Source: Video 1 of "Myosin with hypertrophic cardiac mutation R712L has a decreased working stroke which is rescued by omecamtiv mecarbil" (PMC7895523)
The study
The authors compare purified wild-type (WT) human β-cardiac myosin fragments (HMM, labelled cHMM) with fragments carrying R712L, a mutation that causes hypertrophic cardiomyopathy. R712 lies near the base of the lever arm, beside the binding site of the heart drug omecamtiv mecarbil (OM). They measure enzyme kinetics, filament gliding and single-molecule steps.

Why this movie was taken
It is an in vitro gliding assay, with no cells. Myosin is fixed to a nitrocellulose-coated coverslip, at the same surface density in all panels, and is not itself visible. The bright objects are actin filaments labelled with rhodamine-phalloidin, with ATP present. Four panels: top left WT, no OM; top right R712L, no OM; bottom left WT, 12.5 µM OM; bottom right R712L, 50 µM OM. Captured at 5 frames/s, 100 frames, played at 30 frames/s; the file holds more frames than this, so timing per file frame is unsure. The last image in each panel is a maximum projection of the whole stack, not a time point. Each panel is 96 x 73 µm.

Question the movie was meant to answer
How do the mutation and the drug, alone and together, affect actin filament movement?

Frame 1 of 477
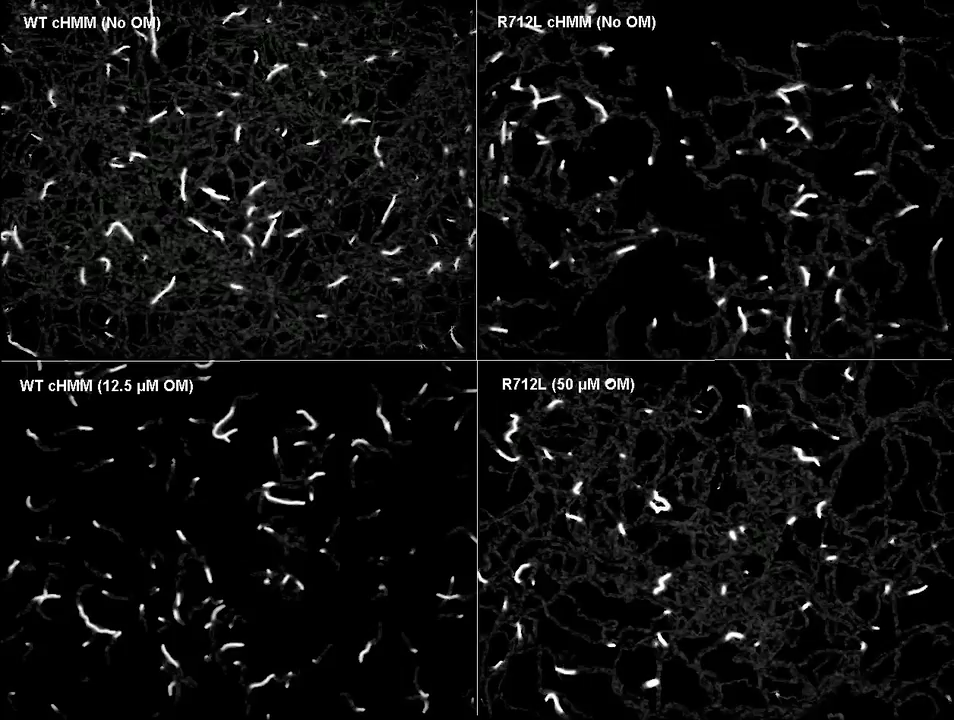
Surface-bound β-cardiac myosin is the motor here, and the rhodamine-phalloidin-labelled actin filaments are its cargo and its only visible readout. Each head binds actin, swings its lever arm as phosphate leaves, releases ADP, then lets go when ATP binds and recocks. Many unsynchronised heads push one filament, pointed end leading, so gliding speed depends roughly on stroke size divided by attachment time, and on any heads that hold on and drag. R712L could disturb how the motor domain drives the lever. In earlier work on WT myosin, OM suppressed the working stroke and prolonged attachment, so bound heads act as a brake. The panels test each change alone and together.

Myosin holds actin near the surface in all four conditions, since filaments a few micrometres long lie in focus, some straight and some bent. One frame cannot give speed. However, the faint trails behind them are probably the end-of-movie projection bleeding through, and if so they preview the paths: a dense mesh for WT, sparser winding tracks for R712L, only short stubs for WT with OM, and extensive tracks for R712L with OM. That hints that OM nearly stalls WT but not the mutant, which the coming frames must confirm.

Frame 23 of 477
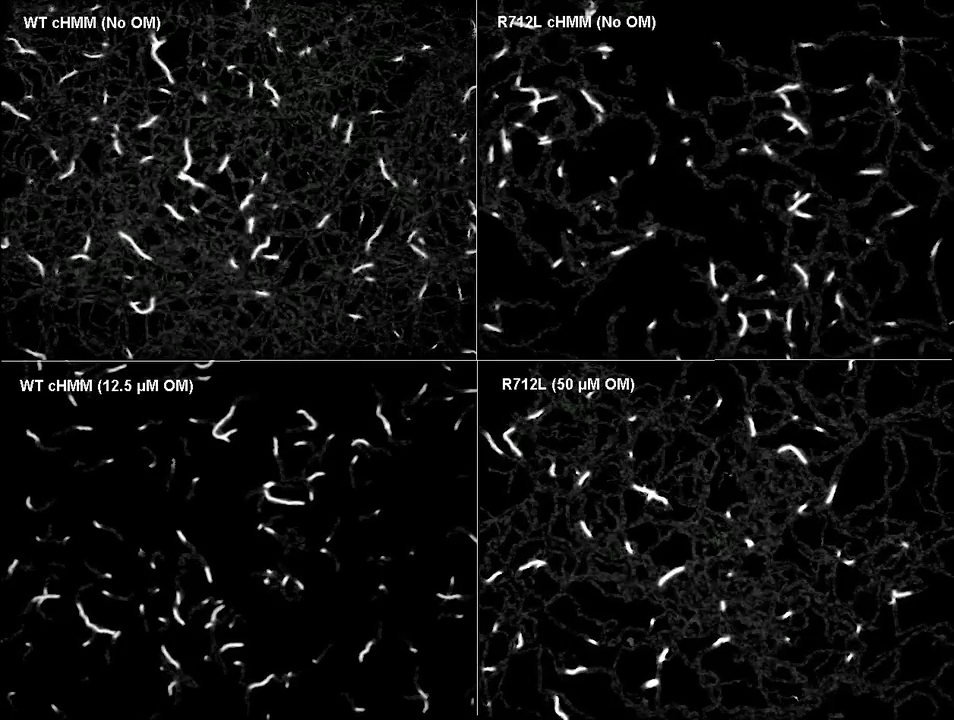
Wild-type heads without drug are driving actin productively: most filaments have advanced several micrometres. One slides along a curve until it bends into a U, its rear following its front, as expected when successive heads capture a wandering leading tip and the next heads pull the rest along. R712L heads move actin far less, with most filaments shifting about a micrometre or less while staying on the surface. The mutant therefore still binds actin, and probably turns its ATPase cycle into too little lever swing, although slower detachment would look similar here.

Wild-type myosin with OM is nearly stalled, its filaments keeping almost the same shapes and places, consistent with stroke-suppressed heads tethering them. R712L with OM does the opposite: its filaments travel roughly 2–4 µm, and a folded one straightens. This supports the hint from the trails. OM is probably restoring coupling between motor domain and lever in the mutant, but gliding alone cannot show that.

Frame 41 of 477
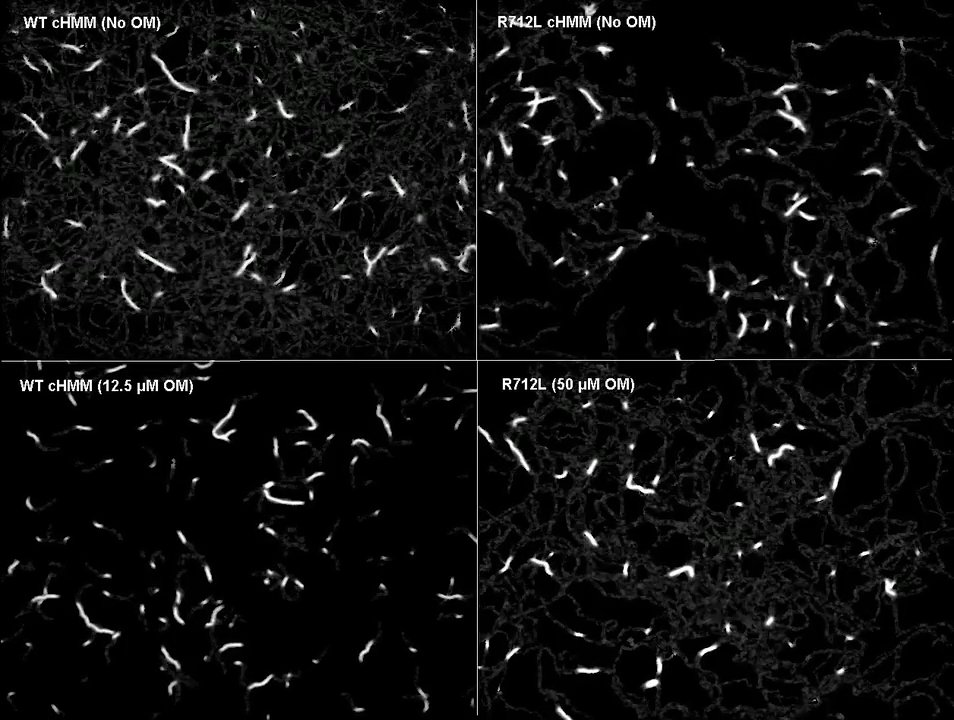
Wild-type heads keep up steady propulsion: typical filaments advance about 5 µm, and the U-shaped one glides out of its bend and nearly straightens as its rear follows the front. R712L heads move most filaments only about 0.8 µm, but each along its own length, so the mutant motor is stroking, slowly. A straight filament that becomes bowed is probably one whose tip is turning. Small strokes, or drag from slowly detaching heads, could explain the low speed.

Wild-type myosin with OM advances actin only about 0.2 µm, so curved filaments look frozen. Actin is stiff enough to straighten if freed, so several long-attached heads are probably holding each filament along its length.

R712L with OM moves nearly all its filaments, by about 3 µm, as one hooked filament straightens and others turn at an end; only a compact one near the lower edge stays put. The drug's rescue thus persists, although it looks partial beside drug-free wild type, and OM-bound mutant heads probably do not act as the same strong brake.

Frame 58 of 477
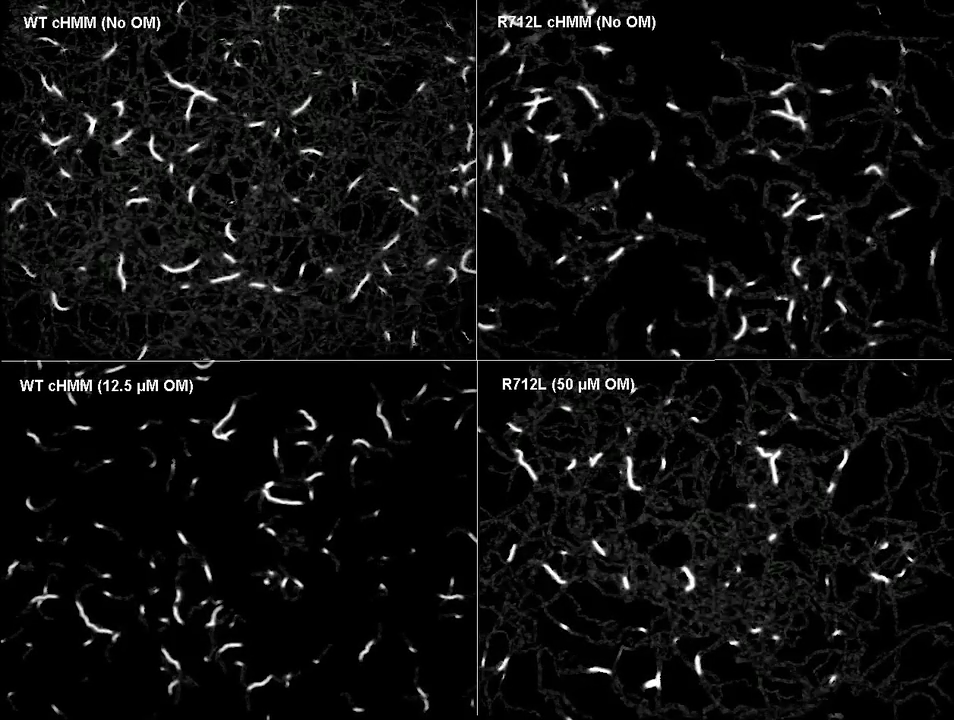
Wild-type heads keep driving each actin filament along its own axis, because actin's polarity, not the randomly placed myosin, sets direction. Crossing filaments show this: one pair slides apart, while another filament advances about 5 µm until its front meets a longer filament that is itself moving. A straight filament also becomes bowed as its leading tip turns and the heads behind keep pushing it along the new path.

R712L heads advance most filaments a little under a micrometre along their own axes. In one crossed pair, a filament slips nearly 2 µm free, so the mutant motor is impaired but working. Wild-type myosin with OM moves its filaments so little, about 0.2 µm, that they look still.

R712L with OM pulls an L-shaped filament around its corner by roughly 4 µm, so its rear straightens behind the front, and a compact cluster of actin opens out. Such directed, path-following movement argues that OM restores effective strokes, rather than merely loosening tethers and letting actin diffuse.

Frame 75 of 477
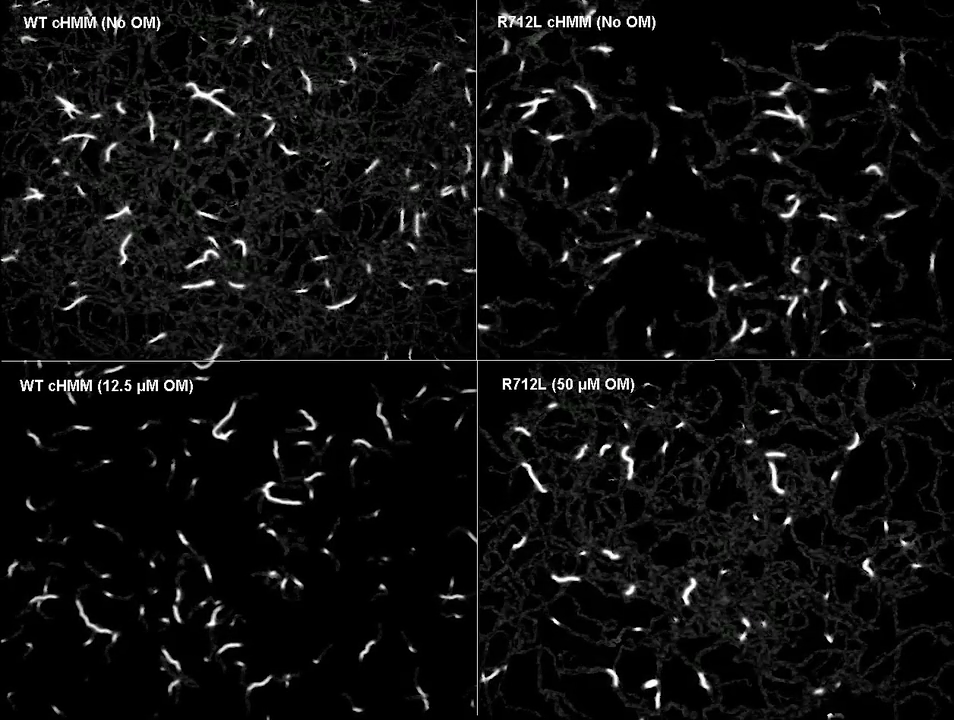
Wild-type heads keep propelling actin, and a longer filament slides about 4–5 µm along its axis while a shorter one lying against it draws alongside. A hooked filament runs out of its bend and straightens as before, while another becomes sharply kinked. Heads near its front probably steer or stall the tip while those behind keep pushing.

R712L heads again glide actin slowly, about 0.7 µm. One filament curls into a hook as its leading end turns and its rear hardly has time to follow. Wild-type myosin with OM remains almost stalled.

R712L with OM moves most filaments about 2–4 µm. Two lying end to end travel the same way, with the front one pulling ahead, and a loose ring of actin disperses. One filament glides on past the compact, held filament near the lower edge after touching it, so active heads lie right beside it. The mutant has four times more drug than wild type, so its motion is not simply from a lower dose. Weaker OM binding to R712L could contribute, but the slow drug-free mutant shows that OM must be acting on it.

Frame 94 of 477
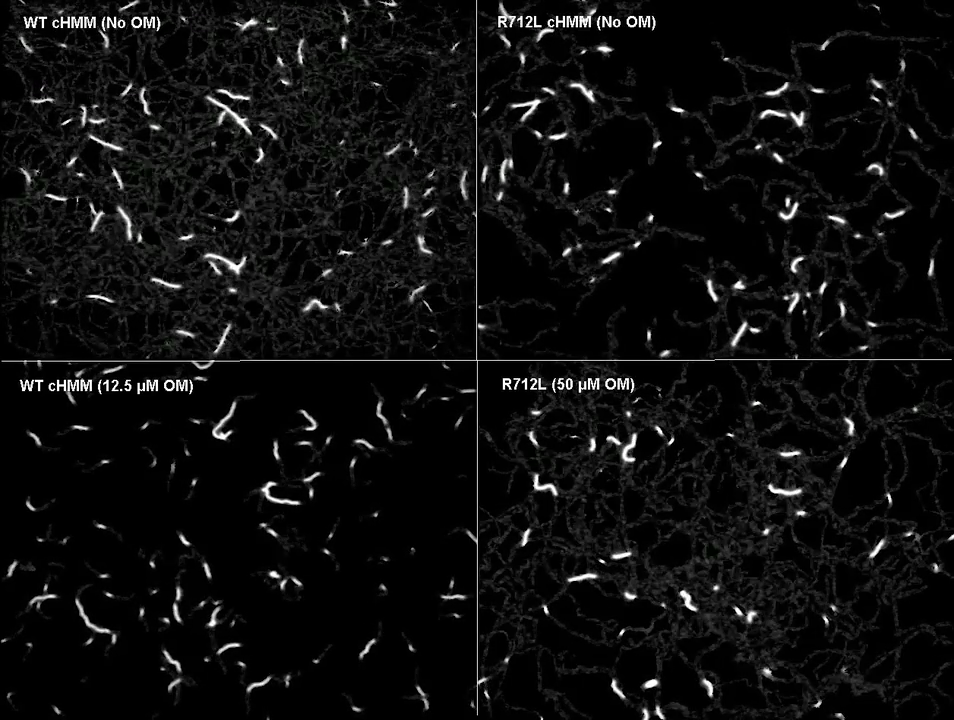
Wild-type heads push hard enough to bend actin in compression. One bowed filament slides about 4–5 µm, then abruptly humps into an arch, probably because its tip was held while heads behind kept stroking. A filament a few micrometres long should buckle under well below a piconewton, so this shows pushing, not full motor strength. Neighbouring filaments slide in opposite directions over the same lawn, as expected if each follows its own polarity.

R712L heads keep actin creeping forward by a little under a micrometre, and some short filaments curl into tighter hooks as they follow a turning tip. Wild-type myosin with OM leaves filament shapes and positions almost unchanged.

R712L with OM draws an upright filament around a turn at its lower end by about 4 µm, so most of it now lies along the new direction. Other filaments advance about 3 µm, one long filament hooks at its tip, and an S-shaped one compacts, perhaps by similar pushing from behind. Apart from the compact filament near the lower edge, nearly every one moves, so the rescue is general.

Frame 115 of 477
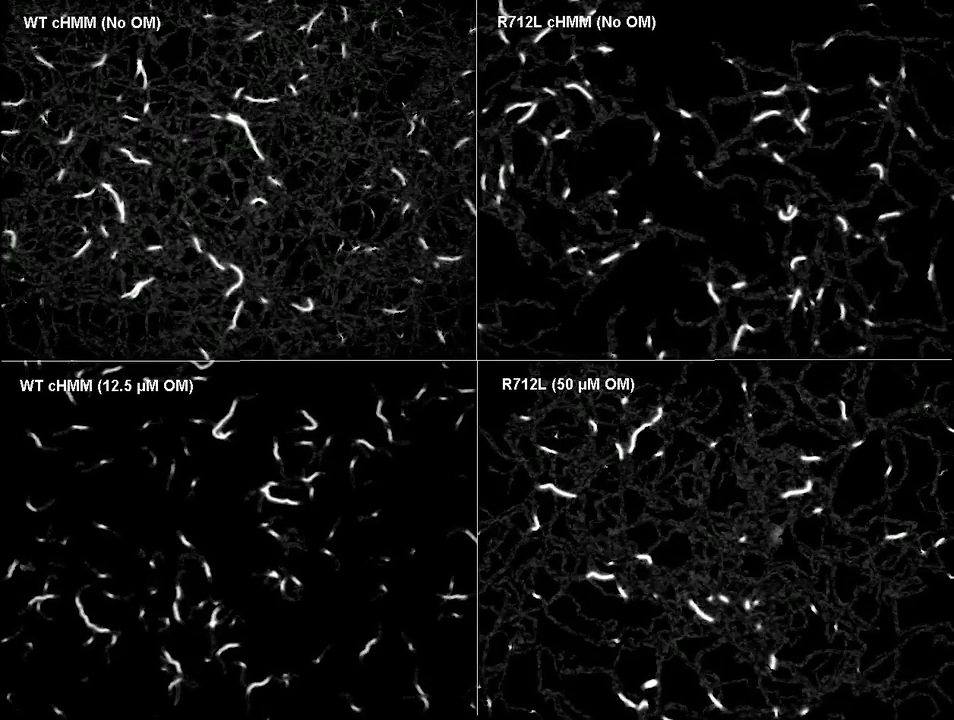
Wild-type heads keep pushing, and the arched filament shows how a held tip resolves. It folds into a tight S while drifting only about 2 µm, then opens into a shallow U, probably as its front came free or new heads recaptured it and actin's stiffness helped unbend it. Nearby, two filaments approach from opposite sides, meet end to end and then overlap without an obvious stall, so each keeps its own polarity-set direction.

R712L heads move most filaments about 0.9 µm. One short filament closes into a U while a second slides in between its arms, probably as its tip keeps turning along a curved path. Wild-type myosin with OM still shifts actin by only about 0.3 µm, bends included.

R712L with OM now unfolds the S-shaped filament that had compacted. Its leading end runs out several micrometres and the body straightens. A step-shaped filament and another compact one also draw out, and other filaments slide about 3–4 µm. Bends that relax during directed travel fit OM-treated mutant heads that stroke and then release, unlike the wild-type brake.

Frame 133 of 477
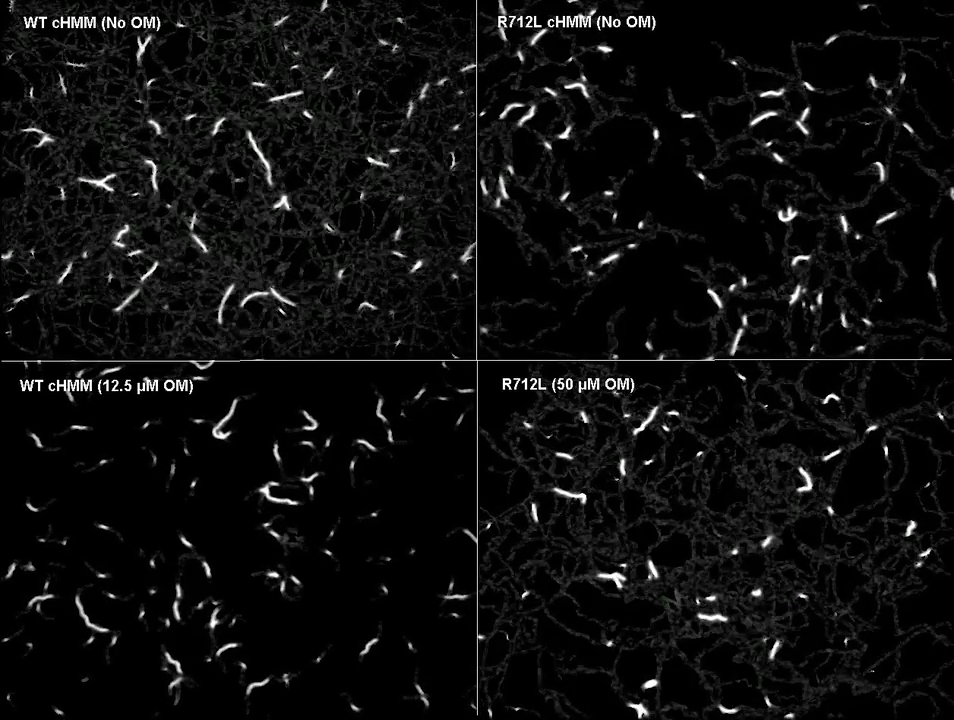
Wild-type heads keep moving each filament independently. What resembled one hooked filament resolves into a short arc and a straight filament, whose tip runs on about 5 µm. Nearby, a strongly bent filament straightens as it slides away from its neighbours, while two others meet from opposite sides, one bowing as it arrives. Another long arch separates into pieces, the lower crumpling into a zigzag. Separate filaments had run together to make that arch, so overlap parting is likelier than breakage, although gliding motors can sever strained actin in other assays (PMC7948409).

R712L heads slide most filaments a little under a micrometre along their axes, and wild-type myosin with OM moves actin barely at all.

R712L with OM continues directed movement: one filament advances about 3 µm, another is driven into a sharp bend, and a branched-looking group separates. The compact filament near the lower edge stays put. Its immobility beside moving neighbours suggests a local hold, perhaps non-cycling heads, rather than uniformly weak drug rescue.

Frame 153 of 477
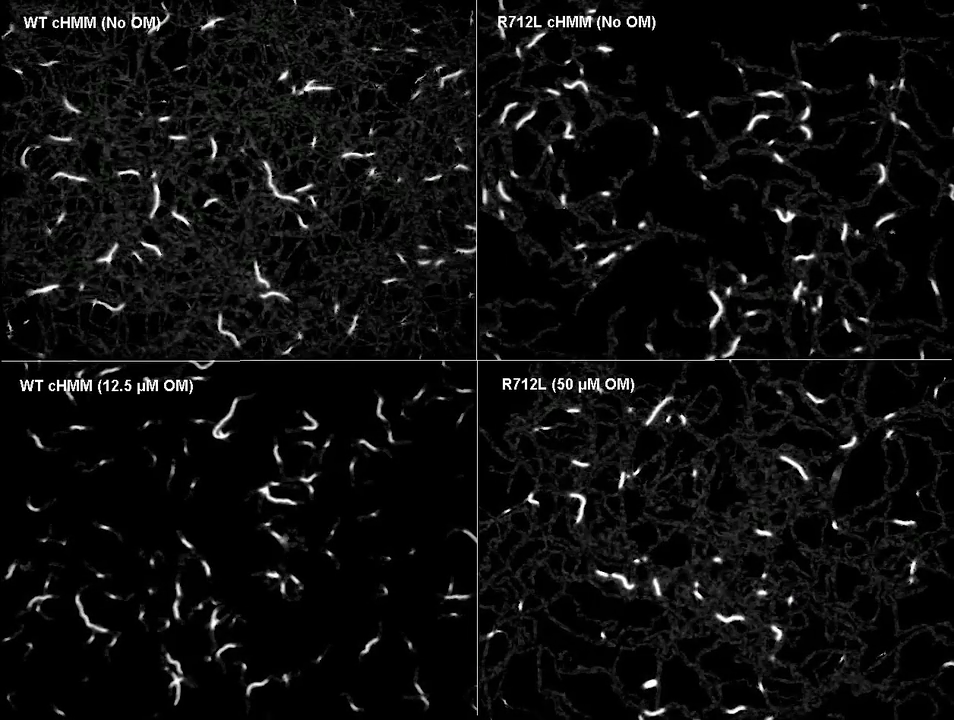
Wild-type heads keep driving each filament along its own path. The short arc and its straight partner meet, fold into a sharp V, then slide past each other and part, so contact bends and perhaps delays them without reversing either. The longest filament advances about 6–7 µm as its front turns a corner and its body follows. A nearly straight pair, the two filaments that had earlier met end to end, separates and goes different ways, so it was an encounter and not a broken filament.

R712L heads still glide actin slowly, about 0.9 µm. One arm of the U leans outward as it advances. Near the lower edge, a blurred filament settles against a neighbour, so the pair briefly looks like one kinked filament; mutant heads can evidently still capture actin. Wild-type myosin with OM moves actin barely at all.

R712L with OM straightens a folded filament as it travels, draws another from horizontal around a right-angle turn, and slides one of two parallel filaments about 4 µm past its neighbour. The compact filament near the lower edge stays put, so its local hold persists despite the drug.

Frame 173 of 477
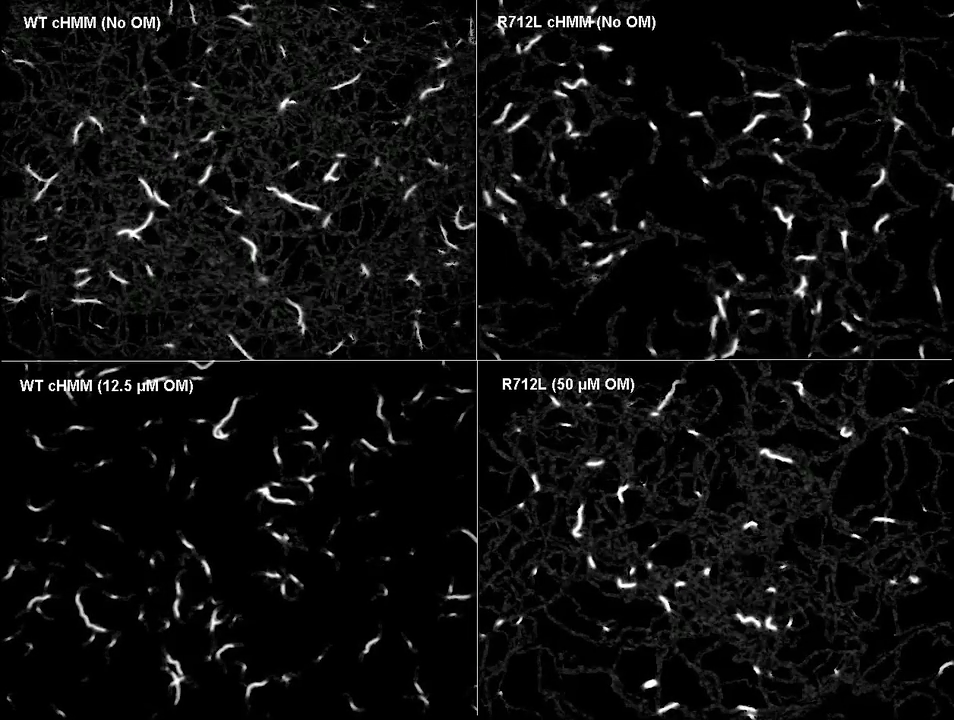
Wild-type heads keep every filament on its own polarity-set course, so lone-looking shapes can be brief encounters. Two filaments converge end to end into what looks like one inverted U, and two others meet to make a Y. Two neighbours instead separate back to back, each advancing about 6 µm, while the long step-shaped filament straightens as it runs forward.

R712L heads advance most filaments about 0.9 µm along their own axes. Thermal bending would also swing them sideways, so this looks like slow gliding by working strokes. The kinked pair near the lower edge begins to slide apart. Wild-type myosin with OM still holds its filaments nearly still.

R712L with OM draws an L-shaped filament out of its corner into a nearly straight line, and others slide about 3–4 µm along their axes. A zigzag group comes apart in different directions, so it was probably several overlapping filaments. Near the upper edge, one filament curls tightly, while the compact one near the lower edge remains held, so the rescue is sustained with that exception.

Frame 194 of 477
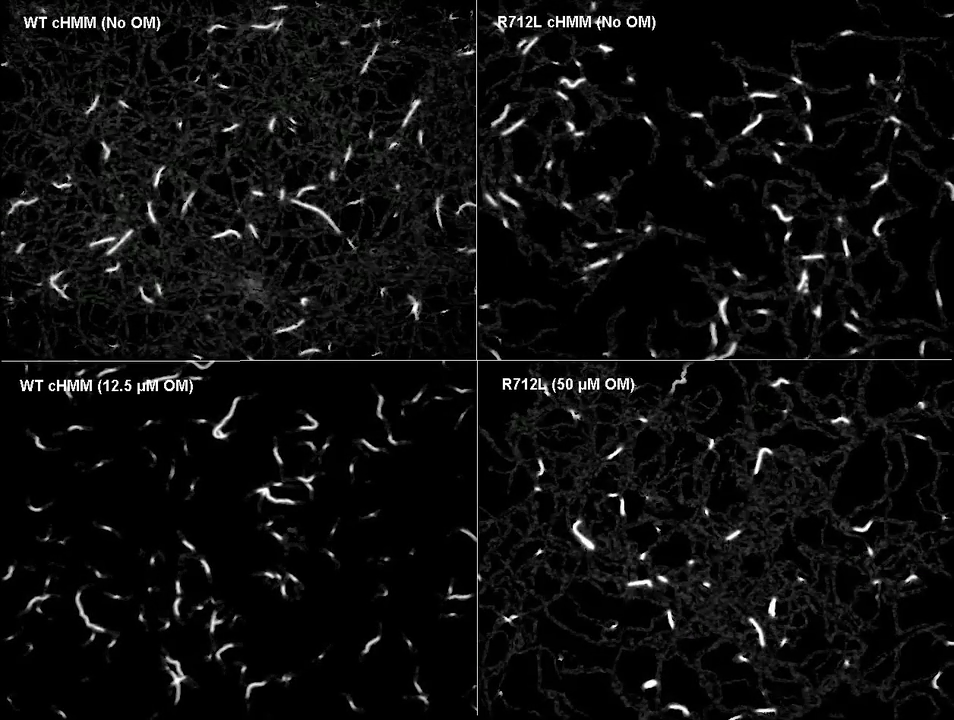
Wild-type heads move neighbouring filaments along opposite courses, which fits each actin's fixed polarity setting its direction. Two filaments from the Y-shaped meeting come to lie side by side, then begin to slide past each other. The inverted U also parts into two filaments, confirming it was an encounter. Another filament folds into a compact hook for part of the interval, then runs out almost perpendicular to its old axis. Its tip was probably held or redirected while heads behind kept pushing.

R712L heads again carry actin forward by about 0.9 µm, and wild-type myosin with OM by only about 0.3 µm.

R712L with OM carries a long filament around a near right-angle turn, its body following the front over about 4–5 µm, and bends another as it slides. A zigzag group resolves into separate filaments, and the tight curl near the upper edge opens. A filament near that edge becomes wavy as it advances, so mutant heads with OM probably push hard enough to bend actin too. The compact filament near the lower edge remains held.

